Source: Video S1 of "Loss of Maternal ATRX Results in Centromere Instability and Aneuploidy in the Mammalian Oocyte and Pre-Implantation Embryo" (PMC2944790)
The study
The authors made transgenic mice in which an Atrx hairpin, driven by the zona pellucida 3 promoter, depletes ATRX by RNAi only in oocytes. They compare transgenic and control oocytes during meiosis and in the early embryo.

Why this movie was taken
It is the control for live imaging of chromosomes; a companion movie shows a transgenic oocyte. Fully grown germinal vesicle stage oocytes were injected with mRNA for histone H2B-GFP, which marks chromosomes (green), held in milrinone for 3-4 h, then matured in vitro in M2 medium at 37°C. The grey background appears to be a transmitted-light view of the oocyte; the paper does not say. Single panel. Laser scanning confocal Z-stack reconstructions (slices every 1.3 µm), one every 20 min, 16 frames; the printed clock runs from 0 to 17975.7 s (about 5 h). How long the oocyte had been maturing at clock zero is not stated. No scale bar.

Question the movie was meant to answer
How are the chromosomes arranged, and how do they move and separate, during maturation of an oocyte with normal ATRX?

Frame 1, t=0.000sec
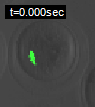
This is a fully grown mouse oocyte, a single large cell inside its zona pellucida, and it appears to be well into meiosis I. Milrinone inhibits the phosphodiesterase PDE3A, keeping cAMP high and CDK1 low, so the oocyte stays arrested in prophase I. After washout, CDK1 activates, the germinal vesicle breaks down and the homologous pairs (bivalents) condense. In mouse oocytes generally, a spindle without centrioles then aligns the bivalents and actin moves it to the cortex. Loss of cohesin along the chromosome arms lets homologues part, and one set leaves in a small polar body.

H2B-GFP marks all the chromatin, so the movie tests whether chromosomes in an oocyte with normal ATRX align and separate as coherent groups, the baseline for the ATRX-depleted oocyte.

Here the chromosomes already form one compact bar, with no germinal vesicle outline and no polar body visible, which fits late prometaphase or metaphase I. The bar sits well off-centre and lies roughly parallel to the nearest cortex. The unlabelled spindle therefore probably points at that cortex and may already have migrated, though it could also have formed off-centre. Faint signal at the bar's edges could be bivalents not fully aligned, but individual chromosomes are not resolved.

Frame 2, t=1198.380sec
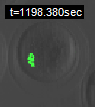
The oocyte is still in meiosis I with its homologues together: over these 20 minutes the chromosomes stay in one group, and neither two separating sets nor a polar body appears. The group has become broader and more ragged, with small gaps between patches of H2B-GFP where there was a nearly solid bar. Bivalents are probably still shifting along the spindle axis as kinetochore attachments are made and corrected. In mouse oocytes this phase lasts hours, and the spindle checkpoint restrains APC/C, so securin and cyclin B1 persist and separase cannot yet cleave arm cohesin. A slight roll of the plate relative to the viewing axis would also broaden it, and at this resolution the two cannot be told apart.

The whole oocyte drifted a little, and allowing for that, the chromosomes lie at most slightly closer to the nearest cortex. That is compatible with slow spindle migration but too small to establish it.

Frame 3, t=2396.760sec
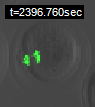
The oocyte has gone through anaphase I: homologues have parted into two sets of similar size, about a fifth of an oocyte diameter apart. Checkpoint silencing must have released APC/C, which destroys securin and cyclin B1, so separase could cut REC8 cohesin along the arms. Sister chromatids normally stay paired because shugoshin protects centromeric cohesin, although this view cannot show it.

The sets separated along the axis toward the nearest cortex, supporting the earlier guess about spindle orientation. The outer set now sits in a gap in the oocyte's dark margin, and a faint new outline bulges beyond it toward the zona, so extrusion of the first polar body has begun, though closure of the actomyosin ring is not visible. The main cell body has shifted away from the zona on this side without clearly narrowing, probably because the growing bulge takes up that space. A faint H2B-GFP projection from the inner set toward the outer may be a trailing chromosome arm or a lagging chromosome.

The earlier ragged plate, read as attachment correction, could equally have been bivalents just starting to separate.

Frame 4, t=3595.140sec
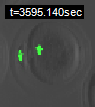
The oocyte has largely completed meiosis I: one homologue set now lies outside its margin, in the space beneath the zona, and has almost certainly been packaged into the first polar body. The gap between the sets has nearly doubled, to about a third of an oocyte diameter, probably through elongation of the spindle midzone (anaphase B) and cortical outpocketing. The oocyte's dark margin now runs between them, and its near side has drawn back from the zona, which fits an actomyosin ring pinching off the polar body. Whether the midbody has been cut cannot be seen.

Both sets have tightened into narrow bars of similar size with no H2B-GFP bridging the space between them, so the earlier faint projection did not persist as a detectable bridge or stranded chromosome. Short projections remain on each set, possibly chromosome arms. Mouse oocytes normally go on without rebuilding a nucleus or replicating DNA, but their chromosomes partly decondense in a brief interkinesis that begins about 40 minutes after anaphase onset (PMC6680117). These bars show no sign of that yet, as expected 20 to 40 minutes after the sets parted.

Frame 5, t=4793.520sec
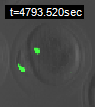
The oocyte is passing from meiosis I toward meiosis II. Its retained set has shortened from a bar into a compact clump, slightly nearer the cortex. In other mouse oocytes chromosomes are most tightly gathered, and partly decondensed, in the interkinesis that follows telophase I (PMC6680117), and 40 to 60 minutes after anaphase onset fits that stage. The strong, featureless H2B-GFP signal cannot tell condensed from partly decondensed chromatin, and a plate turning in depth could also shorten it.

The polar body's chromosomes have shifted about a fifth of an oocyte diameter along the space beneath the zona and tilted, so the two sets no longer face each other along the old spindle axis. The visible part of the polar body's outline moved much less, and the chromosomes now lie toward one end of it, so much of this displacement may be inside the polar body. An intact, stiff midzone should resist it, so the central spindle has probably been dismantled or bent.

The oocyte's margin, interrupted earlier, is now a smooth line facing the polar body, supporting furrow closure, though a thin midbody could persist. The faint speck far across the oocyte is too small to call a stray chromosome.

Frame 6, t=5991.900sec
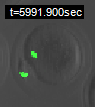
The oocyte appears to be in the pause between meiosis I and II: its retained chromosomes stay in the same compact clump, 60 to 80 minutes after anaphase onset, when other mouse oocytes are typically in interkinesis (PMC6680117). They advanced with the cortex without clearly nearing it. Meiosis II spindle assembly may be starting, but no individual chromosomes have emerged.

The oocyte's margin, drawn back from the zona during polar body extrusion, now bulges outward again above the polar body, leaving a shallow dent where the two cells face each other. This could be loss of actomyosin tension once the contractile ring is finished, or simply the cortex filling space that the polar body has left.

The polar body's outline has moved along with its chromosomes this time, so at least part of the displacement is movement of the whole body. The retained set moved around the oocyte in the same direction through a similar angle, and the distance between the sets barely changed. A shared rotation inside the zona is possible, but the cytoplasm's texture turned less than the chromosomes did, so the two sets may instead be carried near the cortex or held together by a midbody. The distant speck has gone, arguing against a stray chromosome.

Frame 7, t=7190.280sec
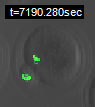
The oocyte appears to be entering meiosis II, probably prometaphase, with its chromosomes loosening from the clump left after anaphase I. The retained set keeps a dense core but now has projections and a faint loop of H2B-GFP on the side toward the polar body. In mouse oocytes prometaphase II begins when chromosomes become individual again after interkinesis, about 80 minutes after anaphase onset (PMC6680117), which matches the timing here. Sister-chromatid pairs are probably being captured and moved as the new spindle organises, although the loop is near the resolution limit and a tilt in depth could also expose it. No chromosome has clearly separated from the group.

The polar body is now a distinct, rounded cell seated in the dent of the oocyte's margin. Its chromosomes also look more open, with a gap in the mass.

Both sets moved the same way again while the oocyte's outline barely shifted. The cytoplasm's texture did not visibly turn with them, which weakens the idea of the whole oocyte rotating inside the zona, at least in this plane. The retained set travelled somewhat farther, bringing the two slightly closer; local cytoplasmic movement or spindle reorientation near the cortex are more likely contributors.

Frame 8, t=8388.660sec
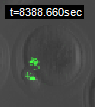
The oocyte's chromosomes are spreading apart, strengthening the case for prometaphase II. The retained set has lost its single dense core and become an open cluster, roughly half again as wide, with H2B-GFP patches separated by gaps. Two small patches lie apart on the side toward the polar body, where the faint loop was. They may be sister-chromatid pairs not yet gathered by the new spindle, whose kinetochores are probably still gaining and correcting attachments. At this resolution, they could also be chromosome arms joined to the group by signal too weak to see.

The polar body's chromosomes now form a dense block with a fainter scatter beside it, perhaps because they lack a well-organised spindle, though tilt could contribute.

Both sets again shifted in the same rotational sense while the oocyte's outline stayed put. The retained set also moved outward toward the cortex, and the gap between the sets shrank by about a quarter. Rotation alone cannot explain this; actin-dependent positioning of the forming spindle may contribute.

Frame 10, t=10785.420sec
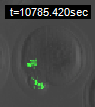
The oocyte is gathering its retained chromosomes, probably moving through prometaphase II toward alignment. The two H2B-GFP patches that lay apart have rejoined the group, which first became a tighter cluster and then a short band with its dense end toward the nearest cortex and one faint patch just outside. This fits kinetochore capture and congression, although no clean plate has formed. If the band is an incipient plate, the spindle would lie roughly parallel to the cortex, as is usual in mouse metaphase II, but tilt could mimic this.

The polar body's dense chromosome block has broken into a chain of clumps with no sign of a nucleus re-forming, as expected without a well-organised spindle.

The polar body has moved on beneath the zona, its outline travelling with its chromosomes. The retained set shared this movement at first, then stopped and edged back slightly, and the gap widened by over a third. The two sets therefore do not move as one rigid body, and the earlier narrowing was not sustained. The cortex beside the retained set bulged outward, so the chromosomes' outward shift brought them no closer to it.

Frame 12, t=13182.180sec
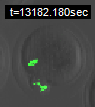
The oocyte has probably completed alignment and reached metaphase II, about three hours after its homologues were first seen apart. The retained chromosomes closed up from a loose band, through a cluster with a small central gap, into a narrow, nearly solid bar with no patch left outside. This fits sister kinetochores attaching to opposite poles, and pulling balanced by centromeric cohesin would hold the pairs at the spindle equator. One end of the bar still faces the nearest cortex, strengthening the earlier guess that the unlabelled spindle lies roughly parallel to it. The set barely moved, so it is probably now held in place. In mouse oocytes, EMI2 normally blocks APC/C here until fertilisation, but arrest cannot yet be judged.

The polar body's chromosomes remain condensed and fragmented, regrouping into one large clump and a few small ones without forming a plate. The polar body crept a little farther beneath the zona, accounting for most of the further widening between the sets.

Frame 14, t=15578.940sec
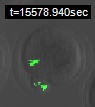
The oocyte is holding its retained chromosomes in place, consistent with metaphase II arrest. Over these 40 minutes the set stays one band at the same distance from the cortex, with no second separation, whereas the homologues parted within a single 20-minute step in anaphase I. In mouse oocytes EMI2 keeps APC/C inhibited here, so cyclin B1 persists and separase cannot cut the centromeric cohesin joining sisters. Forty minutes is still too short to distinguish arrest from a slow metaphase.

The band's edges have roughened, with short projections at both ends and a small notch on the cortical side, but its overall length and width have hardly changed, so the chromosomes have not scattered. The projections may be chromosome arms or pairs shifting about the equator, or a slight tilt of the plate; the band as a whole has turned slightly.

The polar body has nearly stopped moving, so its earlier travel beneath the zona seems to have ended. Its chromosomes remain in unaligned clumps, and a clearer gap now separates the large clump from the smaller ones.

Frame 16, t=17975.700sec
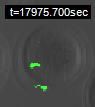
The oocyte is still holding its retained chromosomes together, as expected for metaphase II arrest. They have stayed grouped for about 80 minutes since first closing into a bar, with no second separation. The band was briefly kinked, with a rounded cortical end, then straightened into a compact bar. This fits sister pairs oscillating around the equator under balanced kinetochore tension, so the earlier roughness was probably not lost alignment, although tilt could contribute. A short projection remains at the cortical end. The bar drifted slightly toward the polar body while staying near the cortex; without fertilisation or longer filming, arrest remains an inference.

The polar body's outline has faded, perhaps because it left the focal plane. Its chromosomes remain condensed and unaligned, but the smaller clumps again nearly touch the large one, so the earlier gap was not lasting fragmentation. The faint speck in the oocyte is probably noise, since another lies outside the cell. This control therefore shows coherent homologue separation and regrouping, with no persistent stray chromosome resolved.

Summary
A mouse oocyte divides very unequally: it keeps nearly all its cytoplasm and discards one set of homologues in a polar body. At clock zero the bivalents formed one off-centre bar, consistent with late prometaphase or metaphase I; this had become ragged by 20 min. The homologues parted between 20 and 40 min, presumably when APC/C activated separase and arm cohesin was cut, and a cortical bulge had already begun. By 60 min one set lay outside the oocyte's margin, almost certainly in the first polar body. The retained chromosomes drew into a compact clump at 80–100 min, probably the brief interkinesis of mouse oocytes, when chromatin partly decondenses (PMC6680117). They began loosening at 2 h and spread into an open cluster by 2 h 20 min, probably as a meiosis II spindle captured sister pairs. They regrouped from about 2 h 40 min and formed a narrow bar by 3 h 40 min. This bar roughened and kinked but never separated before filming ended at 5 h, as expected for metaphase II arrest. The polar body's chromosomes broke into clumps and never formed a lasting plate.

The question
The movie answers this partly. In this control oocyte the chromosomes gather into one group, separate into two similar-sized sets within a single 20-minute interval, and regroup near the cortex (0, 2396.760, 3595.140 and 13182.180–17975.700 s). A projection seen during anaphase had gone by 3595.140 s, whereas in the companion transgenic oocyte chromatin stays between the two sets for about two hours. Two patches apart from the group at 8388.660 s had rejoined it by 10785.420 s, so no persistent stray chromosome was resolved. However, individual chromosomes, spindle and kinetochores are not visible, early maturation is missing, and 20-minute sampling could miss brief lagging. Normal alignment and accurate chromosome number are therefore inferred. One oocyte of each kind cannot show what ATRX does.

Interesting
1. The retained chromosomes lay parallel to the cortex after anaphase I (3595.140 s) but ended as a bar pointing nearly end-on at it (17975.700 s). The new spindle probably turned, or assembled, parallel to the cortex. Confidence is moderate, because tilt could contribute. Labelling microtubules and perturbing actin would test this.

2. The polar body's chromosomes travelled beneath the zona between about 60 min and 3 h 20 min, with the largest single shift at 60–80 min. The retained set moved in the same sense from about 80 min to 2 h 40 min, then stopped. Whole-oocyte rotation is not well supported, because the cytoplasm's texture turned less than the chromosomes did; flow near the cortex or a midbody transmitting force are alternatives. The movement is clear, its cause is not. Marking the zona and cortex, labelling the midbody and cutting it by laser would distinguish these.

3. The polar body's chromosomes never visibly re-formed a nucleus in about four hours, yet broke into clumps. Sustained CDK1 activity with a poor spindle, or early degeneration, could explain this. The clumping is fairly certain; the degree of condensation is not measurable here, and the cause is a guess. A CDK1 activity sensor, tubulin imaging and a viability dye would test it.

